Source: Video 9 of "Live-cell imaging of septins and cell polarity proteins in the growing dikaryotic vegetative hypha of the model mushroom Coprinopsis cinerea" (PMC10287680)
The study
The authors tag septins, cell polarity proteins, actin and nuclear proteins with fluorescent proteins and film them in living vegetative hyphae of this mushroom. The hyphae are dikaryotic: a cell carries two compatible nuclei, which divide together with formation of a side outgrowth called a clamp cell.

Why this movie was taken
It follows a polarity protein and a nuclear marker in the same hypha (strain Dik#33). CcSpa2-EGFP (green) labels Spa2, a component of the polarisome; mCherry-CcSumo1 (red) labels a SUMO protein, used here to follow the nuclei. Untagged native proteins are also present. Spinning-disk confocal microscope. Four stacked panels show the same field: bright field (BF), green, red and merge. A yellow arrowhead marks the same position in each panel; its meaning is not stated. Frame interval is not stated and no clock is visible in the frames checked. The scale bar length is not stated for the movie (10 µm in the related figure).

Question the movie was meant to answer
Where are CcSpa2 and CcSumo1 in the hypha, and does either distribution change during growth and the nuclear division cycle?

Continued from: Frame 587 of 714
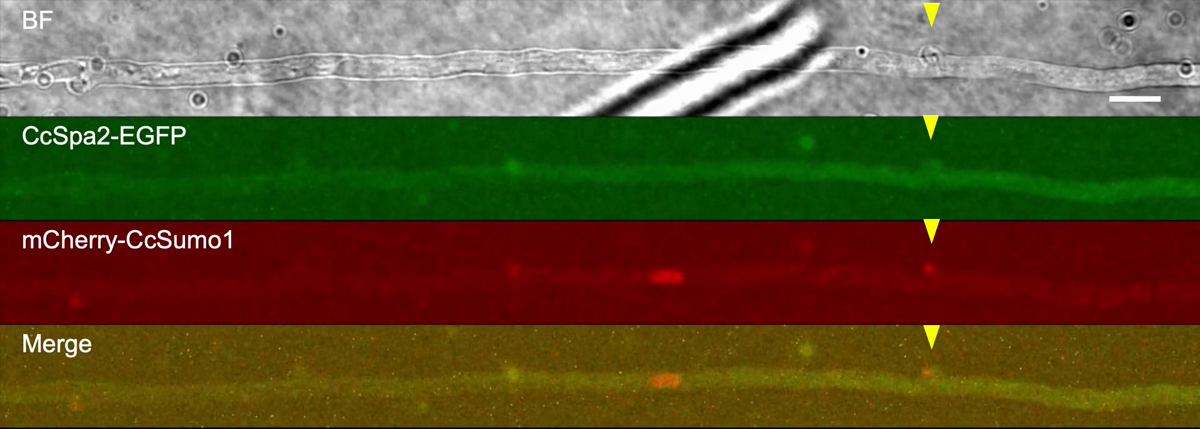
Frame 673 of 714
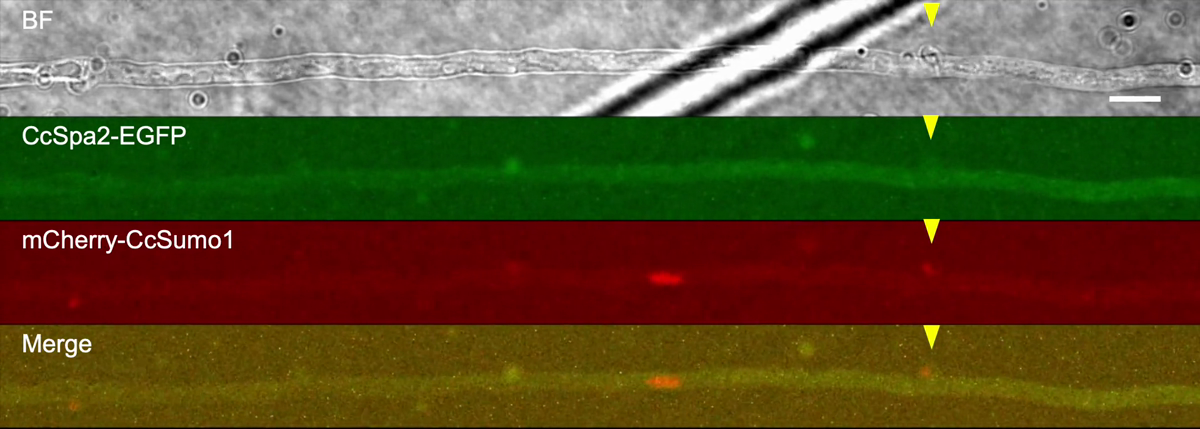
The division products have settled into a holding pattern on the rear side of the new septum: one nucleus waits in the clamp and its presumed partner hovers behind in the subapical cell. The rear nucleus drifts back in small steps by about a third of a scale bar, then returns late in the interval, ending almost where it began about five bars behind the clamp. This small oscillation continues the earlier reversal and fits near-balanced opposing pulls, probably from microtubule motors. Its outline becomes slimmer while mCherry-CcSumo1 stays concentrated, so it looks like an interphase nucleus, perhaps tilting.

The SUMO dot stays in the clamp without visible release, and the cross-wall at the clamp base is now distinct in bright field. Late in the interval a small dome appears on the hyphal flank just behind the clamp, on the same side. It could be a peg with which the subapical cell meets the clamp tip, or the start of a side branch; either way the subapical cell seems to begin growth at a new site.

CcSpa2 shows no spot at the dome and no band at the septum, so the polarity machinery driving the dome, if Spa2 is part of it, is below detection here. If the clamp must fuse before the dikaryon is restored, that step has not visibly finished.

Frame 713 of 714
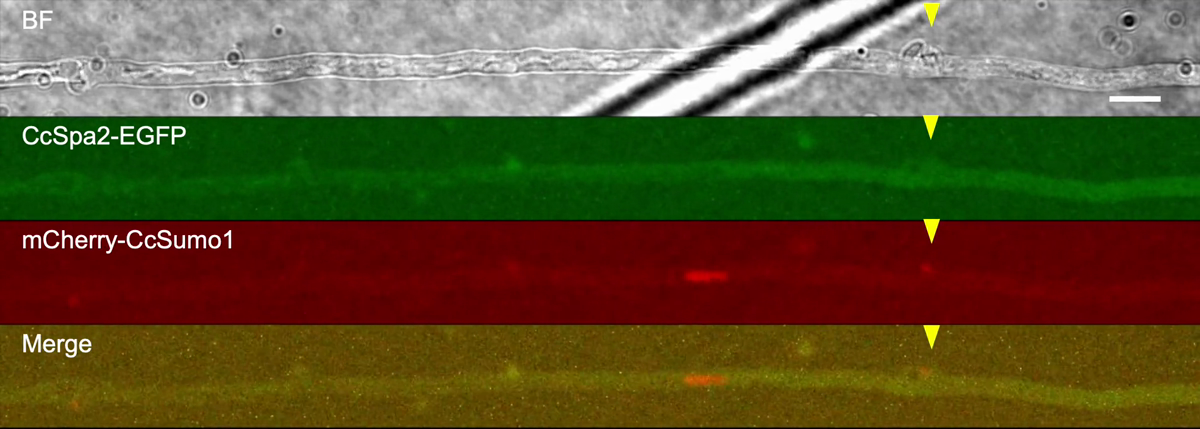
The subapical cell pushes out the new dome just behind the clamp into a rounded outgrowth about 4 to 5 µm long that leans toward the clamp. It enlarges steadily from the small dome rather than appearing with a focus change, so this is growth. It is probably either a peg meeting the clamp tip or a young side branch: in another movie of this study a branch grows out next to an older clamp septum. Only weak CcSpa2 signal outlines it, with no tip spot, so its polarity machinery is not detected.

The rear daughter nucleus leaves its holding position and heads back toward the clamp, probably to meet the partner still waiting there. It barely moves at first, creeps forward, then speeds up sharply at the end. In total it gains about 0.8 scale bars, half of that in the last stretch, and closes to about 4.5 bars behind the clamp. As it accelerates it becomes longer, as expected if microtubule motors pull it against drag. mCherry-CcSumo1 stays concentrated in it, so this is movement of an interphase nucleus.

The SUMO dot remains in the clamp, so the movie ends before nuclear release or restoration of the pair is visible. Whether the outgrowth has begun to fuse with the clamp cannot be told.

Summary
A dikaryotic hypha extends by adding surface at its apex while two nuclei follow, then divide around a side clamp. The title card gives 20 s between acquisitions, 2.5 hours in total and a 10 µm bar, so one movie frame is about 13 s. CcSpa2 forms one apical spot that advances at about 1.5 to 1.8 µm per minute until it leaves the field near frame 245. mCherry-CcSumo1 is diffuse at frame 31, then gathers from about frame 57 in two nuclei whose paths lead back to an older clamp. They move up behind the tip; the leader keeps pace while the follower catches up, stalls (195–229) and closes in again (263–349). Between about 369 and 425 (some 12 minutes) CcSpa2 marks the flank as the nuclei meet, and a clamp grows there. SUMO leaves both nuclei together (441–453), is absent for about seven minutes, then returns to daughters on either side. A diffuse CcSpa2 zone crosses the hypha at the clamp base (about 471–531), a septum becomes visible there by 541–587, and a SUMO dot, probably one daughter nucleus, sharpens in the clamp. The rear daughter retreats, hovers, and turns back by 713, while the subapical cell pushes out a new bulge just behind the clamp (from about 650). Clamp fusion and restoration of the pair are not seen.

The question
The movie answers most of the question. CcSpa2 sits at the growing apex (31, 131, 229), forms a second spot at the emerging clamp (369–425), and then a diffuse zone at the coming septum. Its cytoplasmic pool is largely excluded from interphase nuclei, at about two thirds to four fifths of nearby cytoplasm. CcSumo1 has no tip enrichment. It concentrates in nuclei before division (131, 229), moves into the cytoplasm during presumed mitosis, where cytoplasmic signal rises as nuclear signal falls, and returns to daughters afterward. The study's histone movie supports this: Sumo2 disperses while labelled chromatin stays and divides into four. Both distributions therefore change with the division cycle. SUMO return after the previous division and after this one are about 94 minutes apart. Limits remain: spindles and envelopes are unlabelled, two front daughters were not resolved, and the apex is out of view during division, so apical CcSpa2 then is unknown. The CcSpa2 zone is too diffuse to call a ring.

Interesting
1. The paired nuclei move independently: the follower stalls and surges while the leader tracks the tip until the tip leaves view (195–245). Each may have its own motor balance. Confidence in the motion is high, in the mechanism low. Label microtubules and spindle pole bodies, and impair dynein.

2. The clamp polarity spot arises where the nuclei meet, and a thin SUMO projection enters the clamp before SUMO disperses (369–441). In the histone movie the leading nucleus sends in the same projection and divides there. Nuclei may help place the clamp, or an existing site may capture them. Confidence is high for the association, low for causality. Displace nuclei or depolymerise microtubules, and image Spa2 with an envelope marker.

3. Clamp nuclei may wait unusually long here. A SUMO dot at the older clamp brightens as the first nuclei regain SUMO and is still there at 713, and the new clamp's dot has waited about 50 minutes. In the histone movie a clamp nucleus leaves after about half an hour. Delayed fusion, a failed release or a non-nuclear deposit could explain it. Confidence is moderate that the older dot is a nucleus. Test with a histone label, a wall stain and longer imaging.

